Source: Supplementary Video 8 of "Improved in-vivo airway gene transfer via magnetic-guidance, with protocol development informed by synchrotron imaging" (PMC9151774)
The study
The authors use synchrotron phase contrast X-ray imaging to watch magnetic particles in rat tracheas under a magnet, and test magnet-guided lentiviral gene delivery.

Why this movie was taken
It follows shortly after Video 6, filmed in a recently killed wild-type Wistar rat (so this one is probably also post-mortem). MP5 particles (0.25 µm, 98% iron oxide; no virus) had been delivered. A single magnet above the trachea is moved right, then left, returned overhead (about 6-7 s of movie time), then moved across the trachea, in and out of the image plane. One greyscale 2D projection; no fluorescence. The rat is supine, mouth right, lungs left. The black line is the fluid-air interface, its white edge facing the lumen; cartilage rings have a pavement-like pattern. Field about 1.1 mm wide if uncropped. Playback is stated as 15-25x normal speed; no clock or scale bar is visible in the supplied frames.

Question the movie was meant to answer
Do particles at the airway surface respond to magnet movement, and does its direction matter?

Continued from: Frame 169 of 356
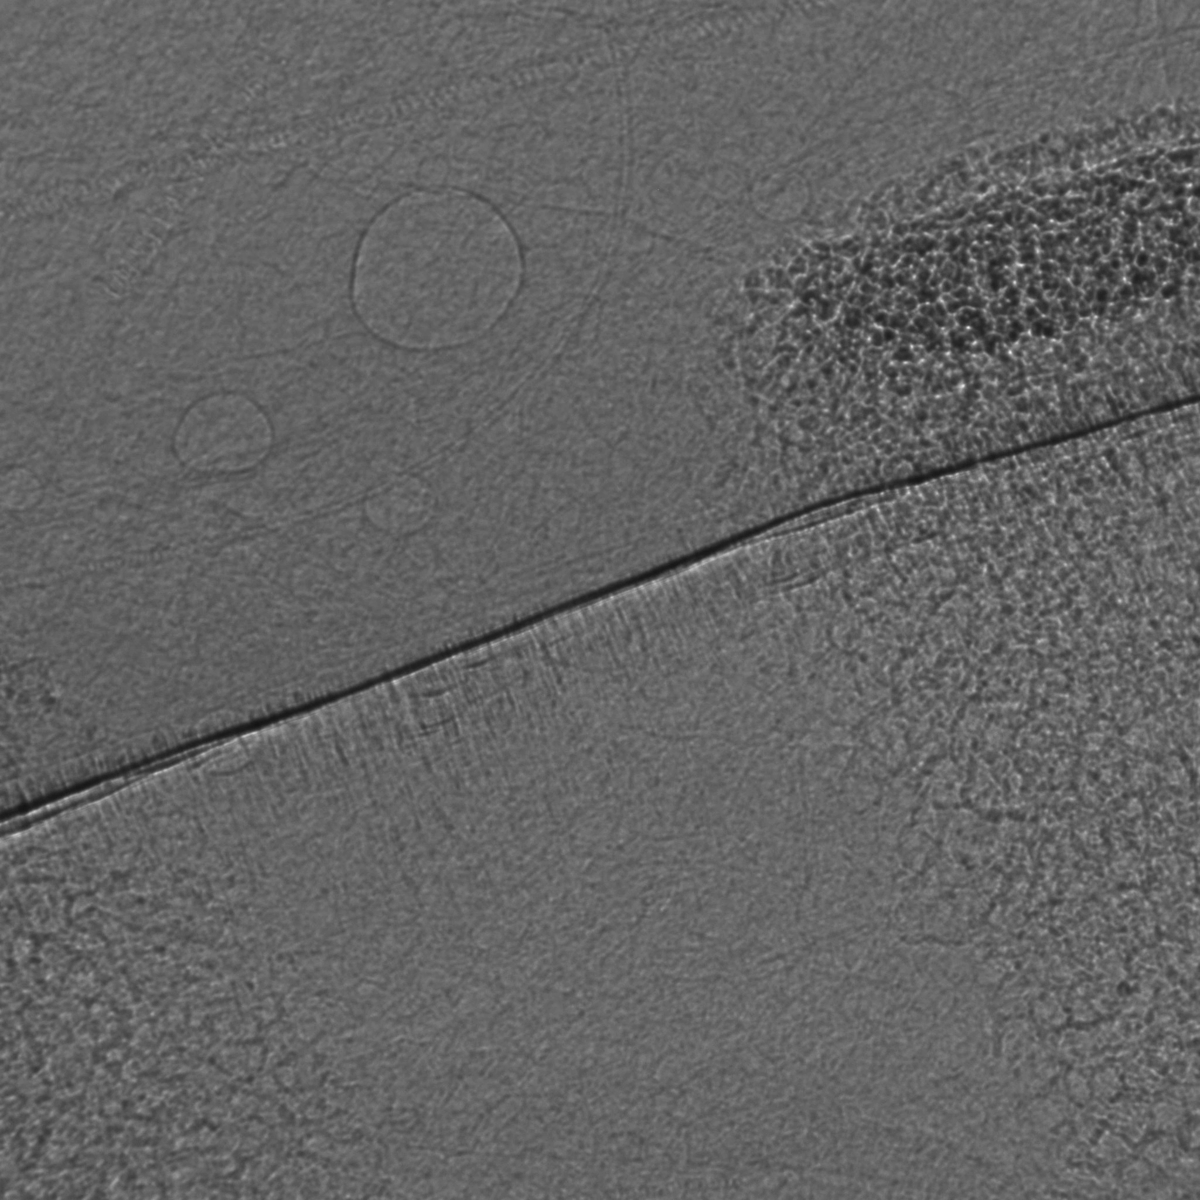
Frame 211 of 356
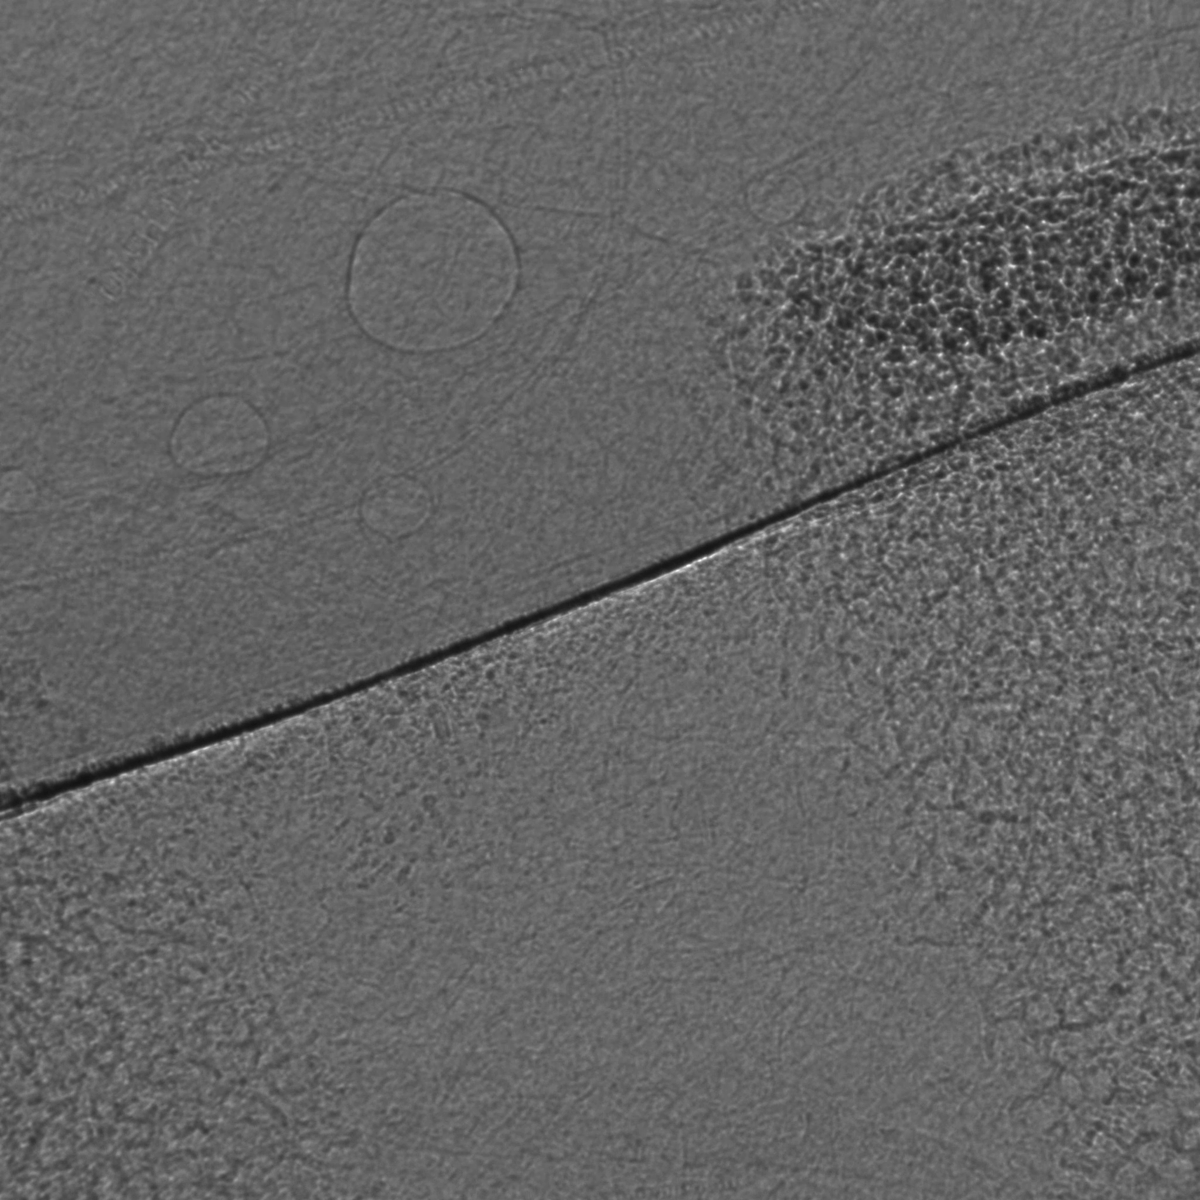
The MP5 chains are now tilting out of the image plane, as expected if the magnet is crossing the trachea. Between the rings, bristles lean modestly toward the mouth, shorten and fan, until mostly fine speckles remain, probably chains seen nearly end-on. The mouthward lean suggests that the magnet's path is not exactly at right angles to the airway. The speckles occupy much the same stretch of wall and at their clearest extend well into the lumen, so foreshortening explains the loss of bristles better than particle loss, although some breakage or merging remains possible. This projection cannot show whether the chains lean toward or away from the viewer.

As they tilt, the air-fluid interface retreats toward the wall by up to about 45 µm under the mouthward ring and less near the lungward ring, then levels off. Roughly four-fifths of the retreat comes while short, leaning bristles are still visible, so a partial tilt is enough to release most of the liquid. The interface hardly moves between the rings, and the cartilage shifts only slightly. The split lines and curved streaks disappear early, so both probably depend on the film being held outward. Fine ripples appearing late beneath the mouthward ring may be flattened chains or wrinkled surface fluid.

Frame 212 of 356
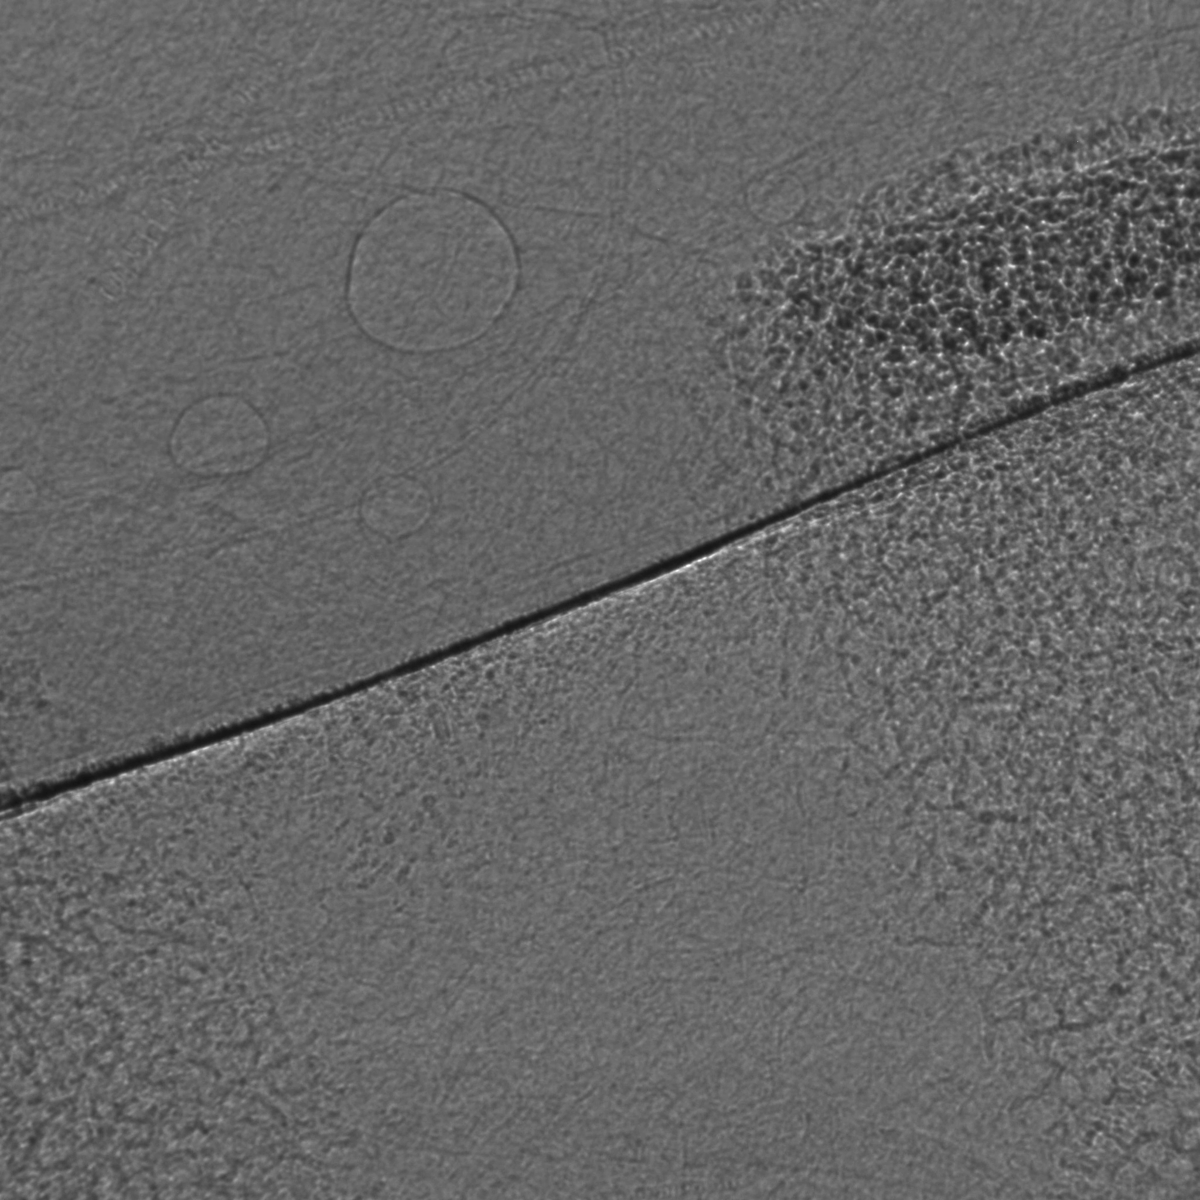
The MP5 chains hold their out-of-plane pose over this single-frame step. Between the rings they still appear as fine speckles below the air-fluid interface rather than long bristles, with no return of length and no new lean toward mouth or lungs beyond frame-to-frame noise. The field direction is therefore probably steady or changing slowly, though chains seen nearly end-on would hide a small further tilt.

The interface stays flattened toward the wall, and the cartilage does not move, so the liquid film has not begun to rebound. The fine ripples beneath the mouthward ring persist, which rules out flicker but still does not separate flattened chains from wrinkled surface fluid. The short, fuzzy fringe on the tissue side of the interface near both rings also remains, so some particles probably stay within or along the film. No speckles visibly sweep along the airway.

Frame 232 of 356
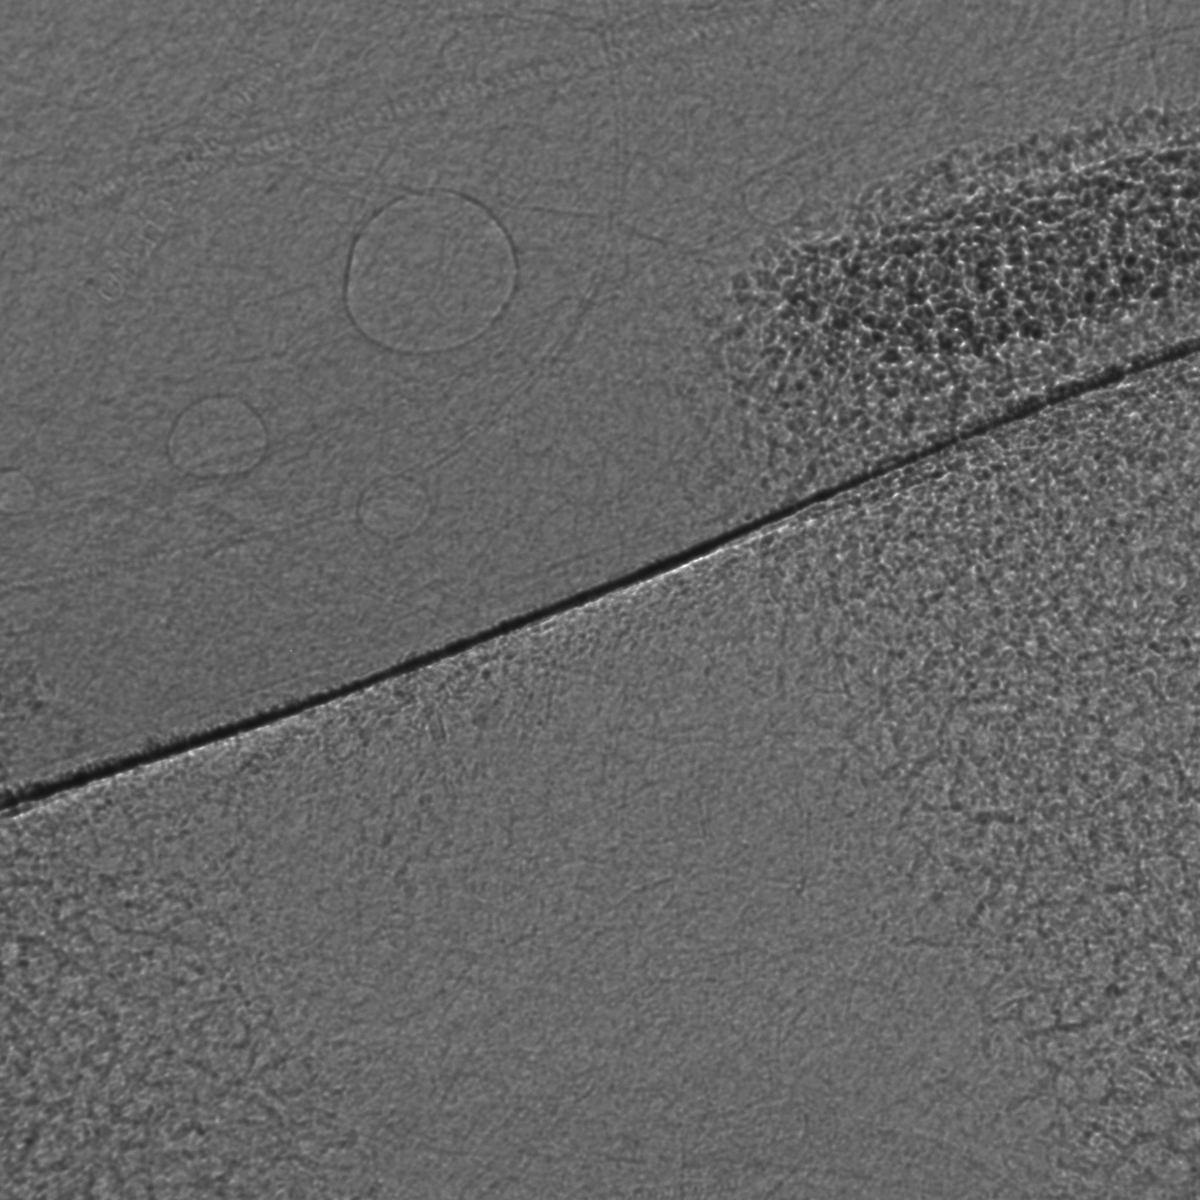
The MP5 chains stay laid over out of the image plane, so the field probably still points largely across the trachea. Between the rings, no long bristles return and no lean toward mouth or lungs develops. The speckles thin gradually, most clearly those farthest into the lumen, leaving a faint grainy fringe close to the air-fluid interface. Because this occurs without visible travel along the airway, a little more sideways tilt, bringing chain ends closer to the wall, is the likeliest explanation. Particles moving across the airway, merging or being lost could look the same in this projection.

The interface stays flattened beneath the mouthward ring, and wall and cartilage shift together by only a few micrometres. The film has therefore probably settled into a near-steady shape while the chains lie down. The fine lines along its lumen side beneath that ring persist, more like a lasting fluid contour or layer of flattened chains than a passing ripple.

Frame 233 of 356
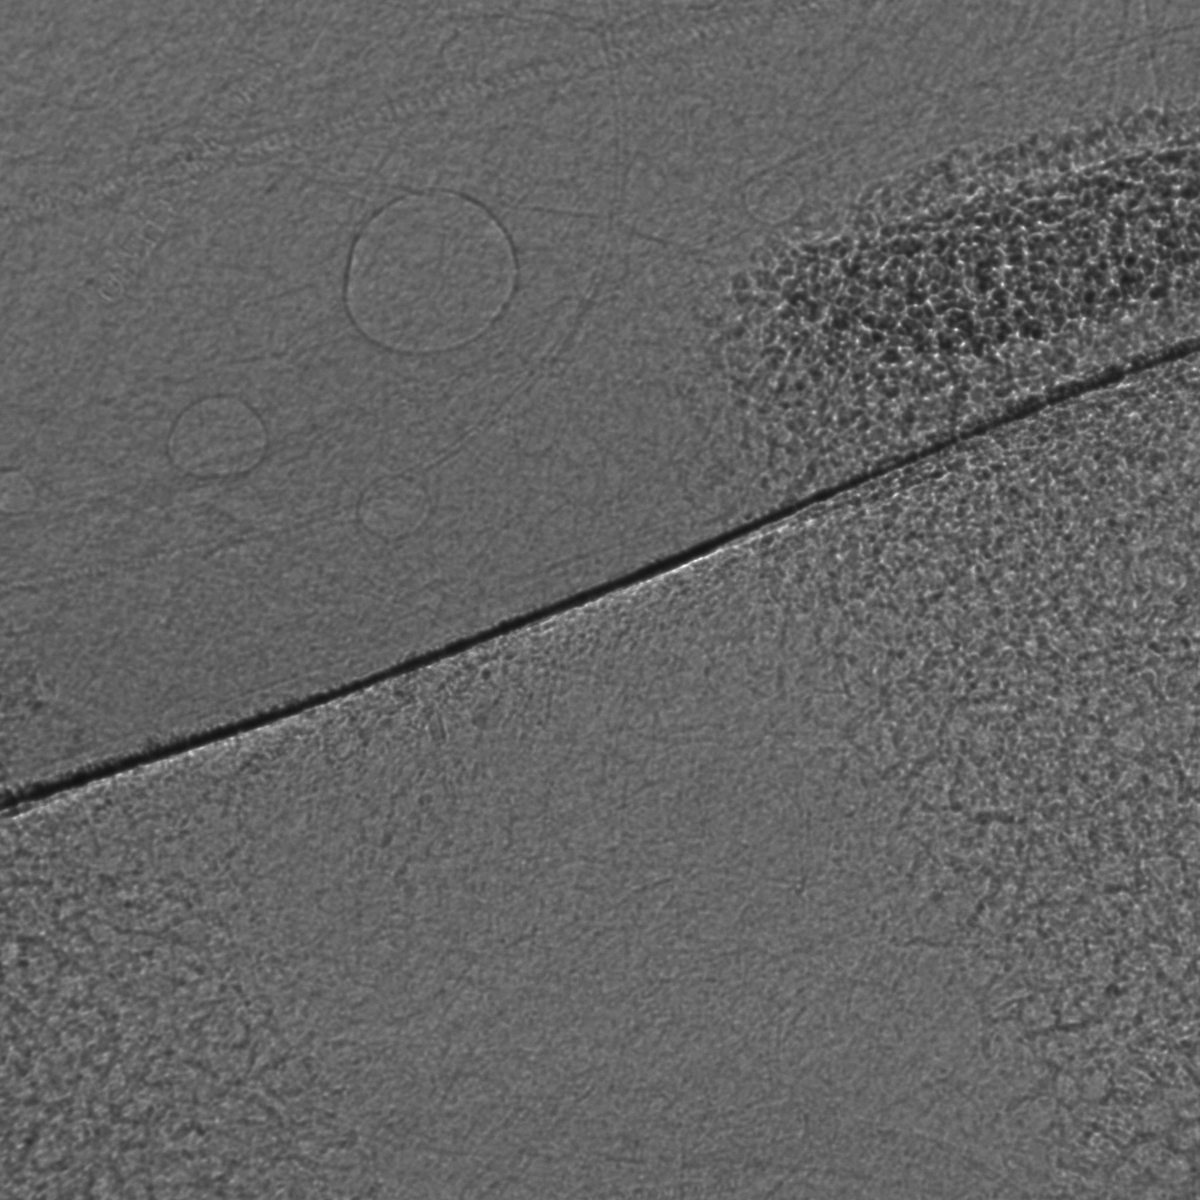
The MP5 chains stay laid over out of the image plane during this single-frame step. Between the rings, the grainy fringe close to the air-fluid interface neither lengthens into bristles nor thins further, and no lean toward mouth or lungs appears beyond frame-to-frame noise. The field therefore probably still points largely across the trachea, though a small further sideways tilt would be hard to see in chains viewed nearly end-on.

The interface and both rings stay in place, so the liquid film keeps its flattened shape and has not begun to rebound. The fine lines on its lumen side beneath the mouthward ring and the short fringe on its tissue side near the lungward ring also persist. No particles visibly sweep along the airway, so the gradual thinning of speckles over the last interval is not continuing as a sudden loss.

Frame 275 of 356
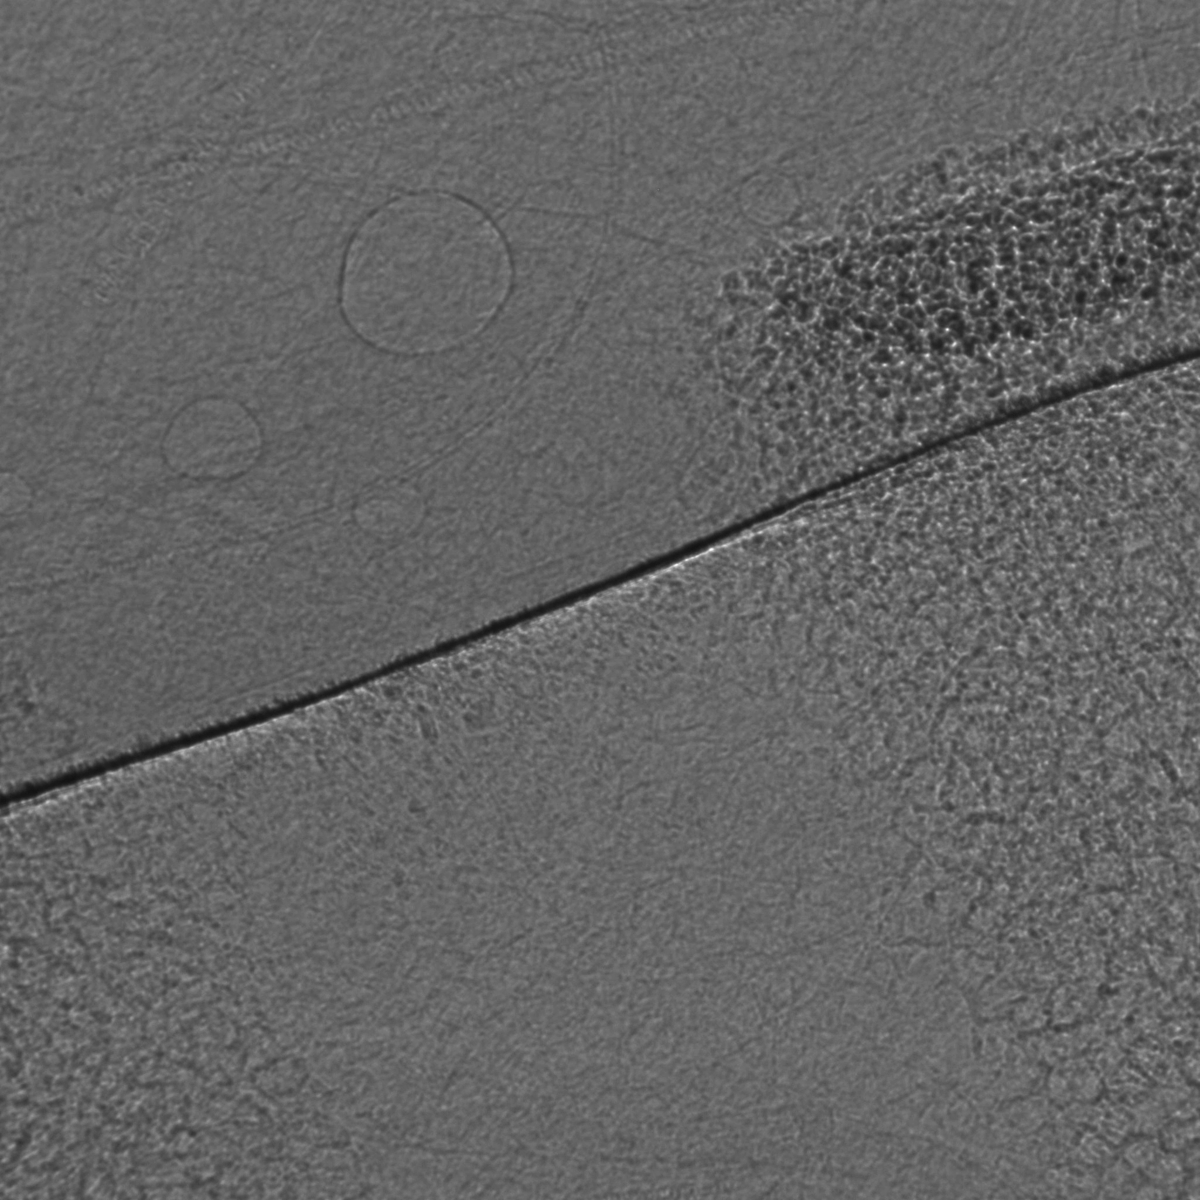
The MP5 chains swing back through the end-on view and begin to return to the image plane, as expected if the magnet has reversed and is crossing back. Between the rings, the speckles stay sparse at first. They then sharpen and again extend deep into the lumen, much as they did on the way out, before starting to lengthen into short, faint streaks at the very end. The chains had therefore probably been carried past end-on by the sideways field, which is why they thinned, and now retrace that path. Recovery of the deep speckles argues strongly against lasting particle loss.

Beneath the mouthward ring, the air-fluid interface holds its flattened shape for most of the interval and moves into the lumen only near the end, by roughly 5-10 µm. The tissue itself drifts about 8 µm toward the lungs, which would not push the interface that way. Elsewhere the interface edges toward the wall by a few micrometres, but fairly evenly, as slow tissue drift would produce, so there is no clear sign of liquid moving along the airway. The film's rebound starts after the speckles recover, which favours rising chains over passive drainage.

